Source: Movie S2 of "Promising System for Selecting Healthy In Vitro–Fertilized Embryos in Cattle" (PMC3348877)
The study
The authors fertilize bovine oocytes in vitro, culture each embryo alone in a numbered microwell, follow it by time-lapse imaging up to 168 h after insemination, and ask which features of its development and oxygen consumption relate to blastocyst quality and pregnancy.

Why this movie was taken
It illustrates how the timing of early cleavage cycles is followed in individual embryos. Two embryos are shown side by side, labelled A and B, each in its own well (the large dark-rimmed circle, 287 µm across). The images are greyscale, with no fluorescent marker described. The embryos are untreated, cultured at 38.5°C in 5% oxygen. The methods give one picture every 15 min through a 4× objective; no clock or scale bar is visible in the frames supplied, and the stretch of culture covered is not stated. Some movie frames are repeats. From the fourth cell cycle on, the authors could not observe every blastomere directly, so they also used movements within the cell mass to judge division rounds.

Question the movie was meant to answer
When do cells divide, move or rest in each embryo, and is the timing the same or different in A and B?

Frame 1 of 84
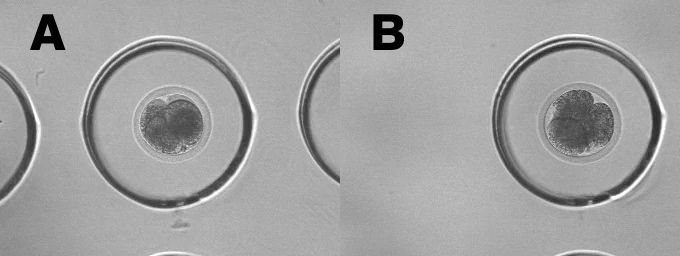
Each well holds one cattle embryo a few divisions old at most, a cluster of large blastomeres sealed inside its zona pellucida, the clear shell that keeps loosely attached cells together. The cytoplasm is dark and granular, as expected of bovine embryos, whose many lipid droplets scatter light and hide nuclei and deeper cells. Cleavage partitions the egg's cytoplasm without growth between rounds, so each division should yield smaller cells within a similar total volume. Other work shows that the first cycles run largely on RNA and protein stored in the oocyte, and that major activation of the embryo's own genome comes around the 8- to 16-cell stage, often with a long fourth cycle. The movie asks when each embryo divides, shifts its cells or rests, and whether A and B keep the same schedule.

Both embryos have already cleaved. A deep cleft separates rounded blastomeres in A, while B shows at least three lobes, with fluid-filled perivitelline space in the notches between them. The cells are still large and individually rounded, so neither embryo has compacted or formed a blastocoel. Overlapping cells prevent an exact count; a stage of roughly four to eight cells is my guess. One frame cannot tell whether either is resting or about to divide.

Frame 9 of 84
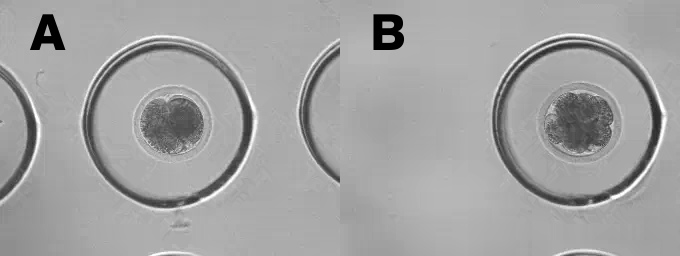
Embryo B is in a cleavage round, and its blastomeres divide one after another. The large cell at its side furrows first, leaving two smaller cells with a new notch between them. On the opposite side a smaller cell bulges out at about the same time, probably also a product of division, though a cell shifting into view could look the same. The top cell stays whole for longer, then splits in two. The daughters fill the same space inside the zona, as expected of cleavage without growth. The staggering suggests that each blastomere enters mitosis on its own clock, set by small inherited differences in cytoplasm or cell-cycle regulators. B was probably near the four-cell stage and is now approaching eight, but hidden cells prevent a count.

Embryo A keeps its deep cleft and two large rounded lobes, with only slight surface shifts and no clear division. It is probably between mitoses, so the two embryos are out of step here.

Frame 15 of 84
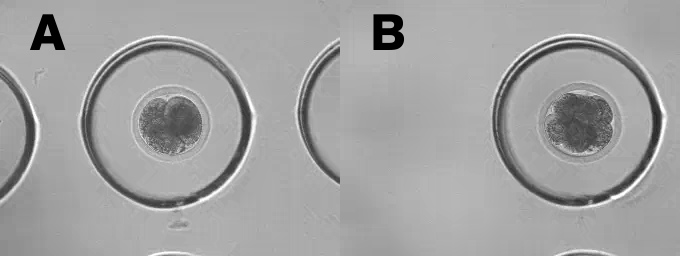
Embryo B appears to be finishing its cleavage round, and its blastomeres are now settling against one another. Early in the interval the cell mass changes outline: its upper edge flattens, opening a wider crescent of perivitelline space beneath the zona, while rounded lobes stay separated by notches on both sides. After that the arrangement holds nearly steady. I see no clear new furrow, so this is probably repacking after division, as daughters leave mitosis, relax their cortical tension and spread against their neighbours. A division hidden deeper in the mass could also push the outer cells into new positions. The distinct lobes argue against compaction.

Embryo A still has not visibly divided. Its two main lobes persist, and by the end the darker one stands out as a rounder cell beside a slightly shifted cleft. That could be early mitotic rounding, but a small turn of the embryo would look similar. A therefore still lags B in this round.

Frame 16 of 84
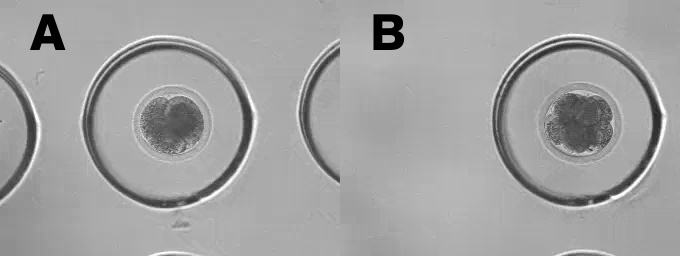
Embryo A still has not visibly divided, and its darker cell keeps the smooth, rounded upper edge that made it stand out. The cleft beside that cell stays open, with a pale crescent along it, and no new furrow crosses either lobe. A's well has returned to its usual place after a small displacement of about 2 µm, so part of the slight change in the lobes comes from position. The cell's roundness therefore remains compatible with preparation for mitosis, when the cortex stiffens and contacts loosen, but a rounded cell can also simply be weakly attached. A division hidden underneath cannot be excluded.

Embryo B keeps its many-lobed form with fluid-filled gaps beneath the zona and shows no more than minor flicker in its borders. This fits daughter cells settling after its cleavage round, with no sign of compaction. B therefore still appears ahead of A, and one step this short cannot show whether either embryo has entered a true resting phase.

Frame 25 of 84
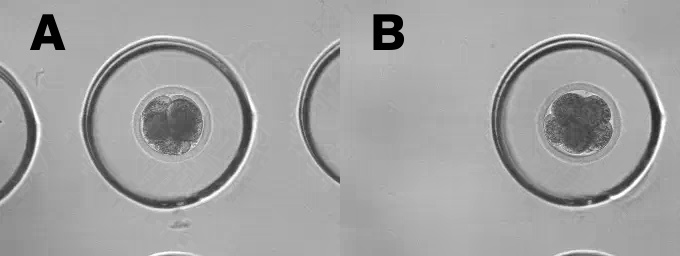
Embryo A has become active and is probably starting a cleavage round on the side opposite its dark, rounded cell. The broad granular lobe there changes within one picture step, about 15 min: a curved border and a shallow side notch appear, and the lobe resolves into a paler upper cell and a darker lower one. The mass then shifts again, the cleft beside the large dark cell deepens, and by the end a nearly straight border separates that still-undivided cell from the dark cell next to it. The suddenness of the change and the lasting gain of separate profiles make division of the lobe more likely than sliding. I did not see its furrow open, and two overlapping cells moving apart could look similar. The large dark cell's sharper edge suggests rising cortical tension or looser contact.

Embryo B stays quiet. Its outer cells round up gradually over the interval, giving a more clearly scalloped outline, with no step that looks like a division. Newly divided cells re-entering interphase could do this. Neither embryo is compacting.

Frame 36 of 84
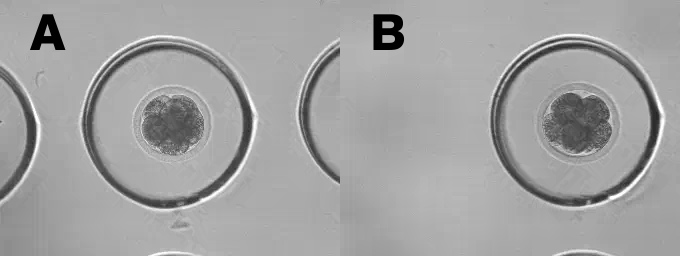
Embryo A's cleavage round reaches its large dark cell. That cell stays whole and rounded through the first part of the interval, then within one picture step gives way to a smaller rounded cell in the middle of the mass and paler cells at its outer side. The new arrangement lasts, and a notch forms on the outer edge between the new lobes. The mass fills about the same space inside the zona, so cytoplasm is being partitioned rather than cells growing. I did not see the furrow itself, but loss of the large profile with a lasting gain of smaller ones makes division the likeliest reading. The dark cell on the other side keeps its size and place. A's round is therefore staggered too, since its opposite lobe changed about 1.75 h before this cell did. A is probably moving from about four cells toward eight.

Embryo B rests meanwhile. Its five outer lobes keep their places with no new furrow. It has been quiet for only about 4 h, less than the roughly 9.5 h that separates the second and third divisions on average in other cattle embryos (PMC10036495), so this need not yet be a prolonged rest. Neither embryo has compacted.

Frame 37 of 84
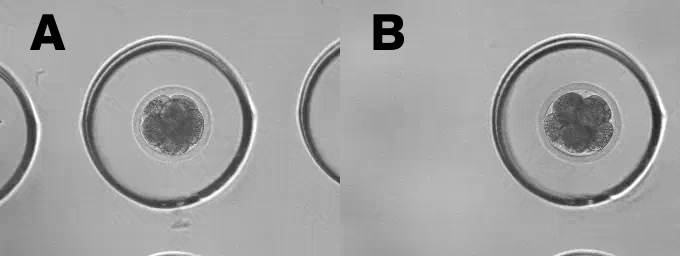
Neither embryo visibly divides over this single step. Embryo B is still resting: the same five outer lobes sit in the same order, the notches between them stay just as deep, and the fluid-filled space under the zona is unchanged. Only the faint borders where cells overlap in the middle look different. Small cortical movements could do this, but so could a slight change in focus, so I would not count it as a division or a real rearrangement. The persistent notches show that cell contacts have not yet spread and flattened as they would in compaction.

Embryo A keeps the smaller rounded lobes it gained in its recent cleavage round, with no further furrow that I can see. That supports reading the earlier change as a lasting partition rather than a passing shift. A has probably entered interphase too, so both embryos look quiet at this moment, though A got there later. One step cannot show how long either will rest.

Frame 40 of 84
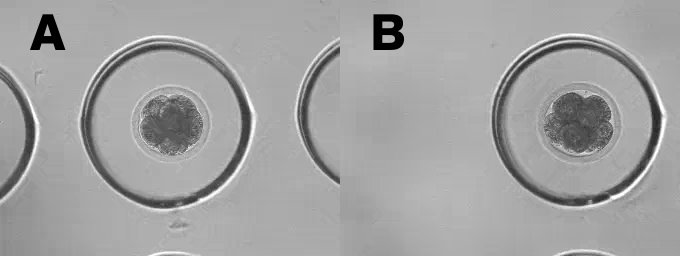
Both embryos remain between divisions, with no new furrow in either. Embryo B's five outer lobes keep their order and deep notches, and its outline does not change. The borders where cells overlap in the middle look slightly different, with the lower cell's rounded edge a little easier to see, but this flicker is no larger than in the rest of its pause and cannot be told from a small focus change. B is therefore resting by both available signs: none of its cells cleaves and the cell mass barely moves. A pause of this kind fits interphase, with cells staying weakly attached and individually rounded.

Embryo A also keeps its smaller rounded lobes, and its mass has become as still as B's, although its well shifts slightly. Its recent partition is holding, so it is probably in the interphase that follows. Neither embryo's cells are flattening together, so compaction has not begun.

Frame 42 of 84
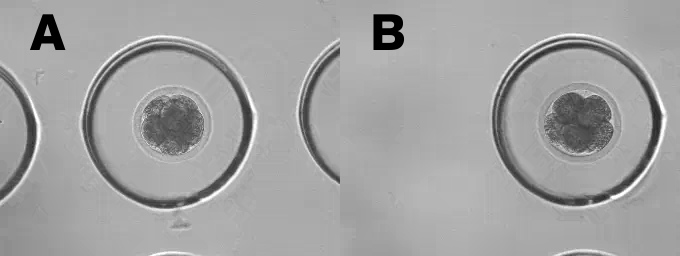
Both embryos go on resting. Embryo B keeps all five outer lobes, with the deep notch between its two upper cells, the gaps beside its side cells and the fluid crescent below the lower cell all in place. The lower cell's border looks broader and softer, but no outer cell changes position and the outline overlaps almost perfectly with the earlier one, so this is probably flicker in an overlapping border rather than sliding or spreading. No cell gains a furrow, and the rounded, separate lobes argue against compaction.

Embryo A likewise keeps its lobes and upper notch. Its well returns from a small displacement, which accounts for much of the apparent change in its inner borders. The rounded cell below the notch remains in place. Without movement or a new division in either embryo, both look to be in interphase, although a division deep in the dark mass could go unseen.

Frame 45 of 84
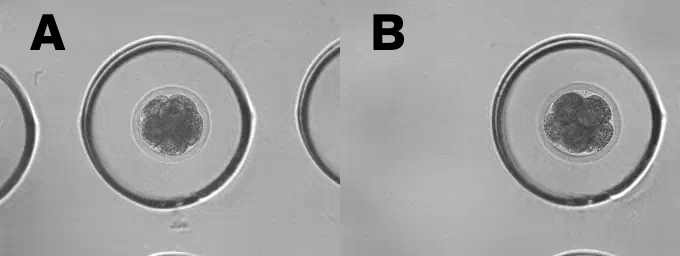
Embryo B is still resting, with each outer cell separately rounded and in the same place. The broad lower cell shows a rounder edge and then a patchier texture, while the rounded upper cell beside it becomes a little clearer near the centre. Neither change alters the outline or adds a lobe, and the mass moves no more than in the earlier part of its pause. The patchiness is therefore more likely to be granular cytoplasm and overlapping borders passing through focus than a division of the lower cell. B's quiet phase continues.

Embryo A keeps the rounded cell below its upper notch, which is clearly outlined, and the rest of the mass changes little. That cell has been recognizable since A's cleavage round, so it is probably one of the daughters lying above its neighbours. No division is evident, and A also appears to be in interphase.

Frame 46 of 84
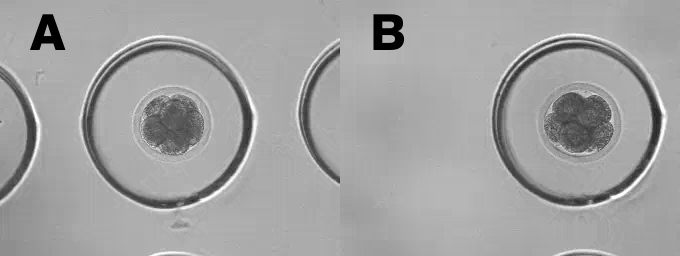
Neither embryo divides or rearranges over this single step. Embryo A keeps the same outer lobes, upper notch and central rounded cell, and a dark cell at its side has a somewhat clearer border with its neighbours below. A's well returns by about 2 µm from a displaced position in the preceding picture, so the clearer border probably reflects position or focus. No pair of daughters appears, so A is most likely still in the interphase that follows its cleavage round.

Embryo B keeps its outer lobes and deep notches, and the broad lower cell shows a single rounded edge. A cell that had divided would not regain one large profile, so this supports reading its earlier patchiness as overlap or focus. B remains at rest, and neither embryo is compacting.

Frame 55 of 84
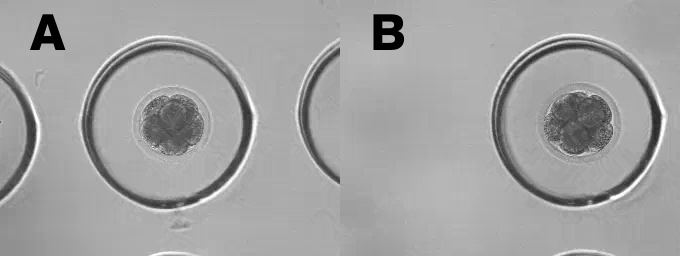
Embryo B's rest ends late in this interval, and a new cleavage round has probably begun. Its five outer lobes and deep upper notch hold almost unchanged until the last pictures. First the lower cell rounds up, gains a sharp border and bulges toward the zona, closing much of the fluid crescent beneath it. In the next picture the large upper cell beside the notch is replaced by two smaller profiles with a border between them, partly filling the notch. The lower cell's rounding fits a cell nearing mitosis, whose cortex stiffens, and the upper cell has most likely divided. Its furrow must have formed between pictures 15 min apart, so I did not see it cut through. About 8 to 9 h have passed since B's first cells divided, close to the average of about 9.5 h between the second and third divisions in other cattle embryos (PMC10036495). The side lobes still bulge, which argues against compaction.

Embryo A keeps its outline, upper notch and central rounded cell, with only flicker in its inner borders. It is probably still in interphase, so A and B are again out of step.

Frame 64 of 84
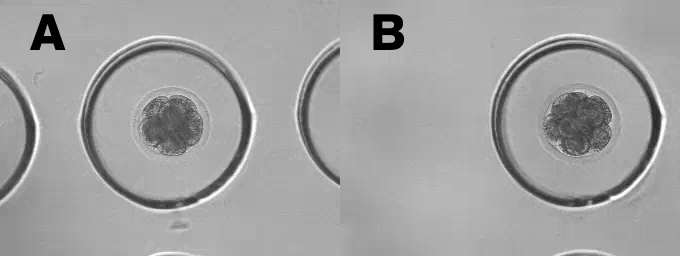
Embryo B's cleavage round spreads from its upper cell to its lower one. The two smaller profiles that replaced the upper cell persist throughout, which supports reading that change as a division. The lower cell stays large, rounded and pressed toward the zona for most of the interval. In the last step it gives way to a smaller cell against the zona and another rounded profile farther in, probably its two daughters. They appear about 1.5 h after the upper cell divided. The neighbouring cells shift as well, and a pocket of perivitelline fluid opens beside the lower cell. Division is the likeliest cause because one large profile becomes two smaller ones, though I did not see the furrow itself and one step cannot show that the change lasts. The side lobe next to the lower cell is still whole, so B's cells are again dividing one at a time. Notches remain, which argues against compaction.

Embryo A holds its outline and upper notch. Its central rounded cell fades and returns as focus varies, with no division, so A rests while B divides.

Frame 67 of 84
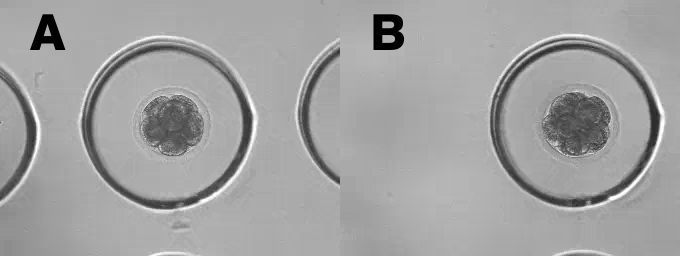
Embryo B continues its cleavage round, which now reaches the lower side cell. That cell was one broad lobe; early in the interval a smaller rounded profile appears within it beside a second, lower piece, and the notch above it becomes shallower. It has probably divided too. The smaller cell against the zona and the rounded profile deeper in both remain visible to the end, so the lower cell's change is lasting and division is well supported. The inner borders soften in the last picture, when B's well is also displaced by about 3 µm, so some of that blurring is optical. More and smaller cells can pack into the same space with shallower gaps, which would explain the changed notch without rising adhesion. The upper notch and the fluid pocket remain, so this is not general compaction.

Embryo A keeps its outline, and its central rounded cell is distinct, with curved borders beneath it. Its return supports the view that its fading was not a division. A is probably still in interphase.

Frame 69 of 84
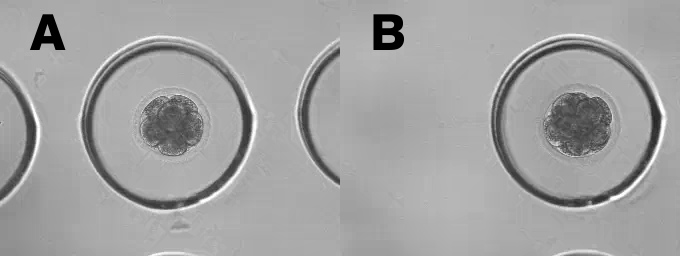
Embryo B appears to be finishing its cleavage round, with its daughter cells settling against one another. The mass still moves slightly more than at rest, but less than when its cells were dividing. The smaller cell against the zona and the two profiles on the upper side are still present, and the inner borders shift and partly blur without another large cell being lost. Newly divided cells leaving mitosis and regaining contact would explain this, although B's well also moves back slightly and a deep division could be hidden. The upper notch and the low fluid pocket remain, and the outer cells are individually rounded, so B has not compacted.

Embryo A keeps its lobed outline, upper notch and central rounded cell, and moves no more than before. It is probably still in interphase.

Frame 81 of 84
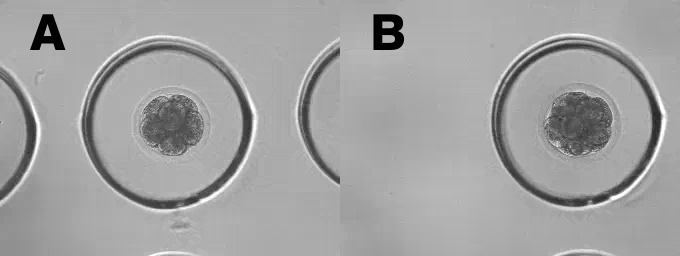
Both embryos are now quiet, but they have reached rest at different times. Embryo A is the longer-rested: its outer blastomeres keep their places and notches throughout, and only overlapping borders in the middle flicker.

Embryo B becomes still after its second cleavage round. Its smaller cells keep their arrangement, including the small cell against the zona and the fluid pocket beside it. A rounded profile near the centre is clearer by the end, without a furrow or pair of daughters. The bulging cells show that B has not compacted.

About 8.5 h have passed since A's large dark cell gave way to smaller cells, while B has rested for only about 2 h. Cattle embryos often show a lag-phase, a pause with no division and little movement lasting at least twice the preceding cycle, most often after the third division but sometimes after the fourth (PMC10036495). A's pause could be the start of one, but it is not yet longer than the interval between B's two rounds. Genome activation is proposed to accompany that lag, but transcription is not measured here. B appears to have gone through one more division round than A within the movie.

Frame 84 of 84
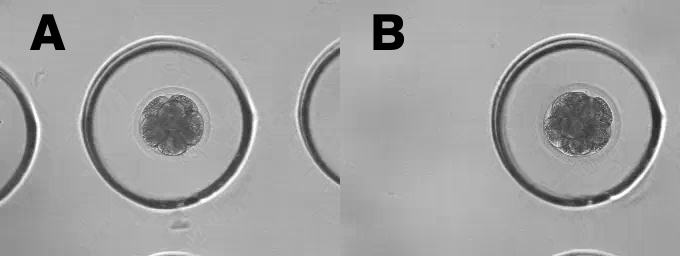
Both embryos end the movie at rest, with no division I can follow. Embryo B's outer cells keep their places, and the upper notch, the small cell against the zona and the low fluid pocket remain. The rounded profile near its centre blurs and then partly returns, so its clearer appearance was not the start of a lasting change. Embryo A likewise keeps its lobes and notch while only its inner borders vary.

Across the movie, B goes through two cleavage rounds, the first at the start and the second about 8 to 10 h later, and in both its cells divide one after another. A goes through one round, between B's two, and then stays still for almost 9 h. The embryos therefore share a quiet state at the end, but probably in different cycles, with B one round further on within the movie. Neither compacts. Hidden divisions cannot be excluded, and the end of neither pause is shown.

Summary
Each cattle embryo divides a fixed volume of egg cytoplasm into smaller blastomeres inside its zona, with bursts of division and movement separated by rest. Only 57 of the 84 frames are distinct pictures, so at 15 min each the movie spans about 14 h, provided none was skipped; the times below use that count. Embryo B cleaves first, its cells dividing one after another between frames 2 and 9 (about 0.25–1.5 h), probably from about four toward eight. It settles by frame 12 (2 h) and rests, its five outer lobes rounding up gradually, until frame 52 (8.75 h). Embryo A divides during that rest: one lobe changes at frames 18–19 (about 3 h), and its large dark cell gives way to smaller ones at frames 28–30 (about 5 h). A then stays still to the end. B begins a second round at frames 54–55 (about 9 h), when its upper cell is replaced by two; its lower cell follows at frames 63–64 and a side cell at frames 64–66 (about 11 h). B is quiet again by about frame 70. Neither embryo compacts.

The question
The movie answers this for visible cells. The timing differs: B divides at about 0.25–1.5 h and again at 9–11 h, whereas A divides once, at about 3–5 h. Movement of the whole mass rises during these rounds and falls to a low level between them, so movement and cleavage agree. B rests for nearly 7 h between its rounds and for about 2 h at the end; A rests for almost 9 h after its round. Both end at rest, but probably in different cycles. In other cattle embryos a lag-phase, lasting at least twice the preceding cycle, usually follows the third division and sometimes the fourth (PMC10036495). A may be entering one a round earlier than B, but A's pause is no longer than B's 8–10 h between rounds, so the movie does not prove it. Overlapping dark cells prevent counts, and without a clock or insemination time the cycle number is uncertain.

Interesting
1. Cells divide one after another in both embryos: within about 1 h in B's first round, and over about 2 h in A's round and in B's second. Sister lineages may drift apart in cell-cycle timing. I am fairly sure of the staggering, less of its exact spread, because deep cells are hidden. Labelling chromatin and imaging in three dimensions would time each mitosis.

2. A large cell rounds up and sharpens before it is replaced by smaller ones: A's dark cell by frame 22, about 1.5 h before it gives way, and B's lower cell at frame 54, again about 1.5 h before. Cortical tension may rise, or contacts loosen, ahead of cleavage. Confidence is moderate for the shape change and low for the cause, with only two cells. Imaging myosin and chromatin together would show whether rounding precedes mitosis itself.

3. A stops after one round while B, already ahead, divides again before resting. Embryos may pause at different cell numbers, perhaps because the long pause follows elapsed time or genome activation rather than a fixed division count. This is a guess from two embryos. Counting nuclei and measuring new transcription in embryos that pause early or late would test it.

